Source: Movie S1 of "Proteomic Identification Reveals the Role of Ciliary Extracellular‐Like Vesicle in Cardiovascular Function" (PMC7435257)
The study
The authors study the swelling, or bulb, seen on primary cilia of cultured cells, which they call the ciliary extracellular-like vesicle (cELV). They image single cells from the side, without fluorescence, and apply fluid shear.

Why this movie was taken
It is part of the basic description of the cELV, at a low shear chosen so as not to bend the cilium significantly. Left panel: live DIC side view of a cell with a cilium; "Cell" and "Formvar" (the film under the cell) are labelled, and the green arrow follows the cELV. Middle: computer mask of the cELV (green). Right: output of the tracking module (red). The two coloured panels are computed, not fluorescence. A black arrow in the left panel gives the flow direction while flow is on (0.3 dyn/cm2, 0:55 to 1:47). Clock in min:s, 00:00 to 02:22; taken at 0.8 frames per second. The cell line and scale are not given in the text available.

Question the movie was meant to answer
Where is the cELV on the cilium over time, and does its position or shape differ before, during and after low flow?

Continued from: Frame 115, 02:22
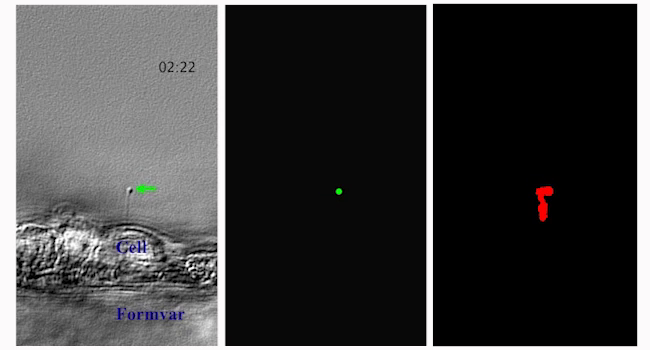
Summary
A primary cilium is a membrane-covered microtubule axoneme rooted at a basal body. Here one cilium carries a compact swelling, the cELV, which behaves as a mobile bulb with pauses and occasional fast moves. It began about two-thirds of the way up the shaft (00:00). Without flow, it dropped to the lower third at 00:18 and to the foot of the cilium at 00:41. Flow began at 00:55 with no sustained immediate response. The bulb lifted around 01:15, climbed over several seconds, paused just below mid-shaft from about 01:20, then jumped to near the tip by 01:38. It stayed there through flow stop (01:47) to 02:22, still attached.

The axoneme remained nearly straight and even leaned slightly upstream during part of the flow, so downstream bending did not move the bulb. Sliding of one membrane-bound swelling fits best, though emptying and refilling elsewhere remains possible. Motor pulling or redistribution of membrane or fluid could drive it; DIC cannot tell.

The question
The movie answers this partly. Position is fairly clear: before flow the cELV moved from the upper shaft (00:00) to the base (00:41); during flow it rose from the base (01:15) to near the tip (01:38); afterwards it stayed near the tip (02:22). The net direction therefore differed between periods, but nothing sustained followed flow onset or flow stop, and fast moves also occurred at rest. One cell without a no-flow control cannot show that shear caused the ascent. In the paper's companion movie at 1.0 dyn/cm2, drag lays another cilium nearly flat downstream within about three seconds, and it stands up again soon after flow stops; nothing like that happens here.

Shape is not answered. The bulb looked compact at 00:00 and 02:22, but apparent changes accompanied focus, which shifted at flow onset and repeatedly during flow. It was hard to outline at the base, and the computed mask stays a uniform disc.

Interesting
1. The bulb alternates holds with moves of up to about two and a half diameters between successive images (00:18, 00:41, 01:38). Focus also changed at 00:18 and 01:38; the step at 00:41, about one and a half diameters, is the cleanest. This could mean local retention followed by slip, or brief motor engagement. I am fairly sure of the pattern, unsure of the cause. Faster imaging of labelled membrane and intraflagellar transport proteins, with acute kinesin-2 or dynein-2 inhibition, would test it.

2. The bulb stays near the tip for about 44 seconds, including 35 without flow. The distal end may retain it, perhaps before release; no shedding is seen. I have low confidence from one instance. Compare dwell times across many cilia with and without flow, using a tip marker.

3. The straight cilium swivels by several degrees in both directions. It leaned toward the future downstream side at rest (before 00:18) and upstream under flow (about 01:20 to 01:30). After flow it swung downstream (02:00 to 02:05) and then upstream (02:17 to 02:22), with the shaft foot shifting slightly and the cell body still. Basal-body movement is likelier than drag or cell drift; confidence is moderate. Actomyosin-driven basal body motion has been proposed in other cells (PMC7105448). Tracking labelled centrioles against cell landmarks, with actomyosin inhibition, would test this.

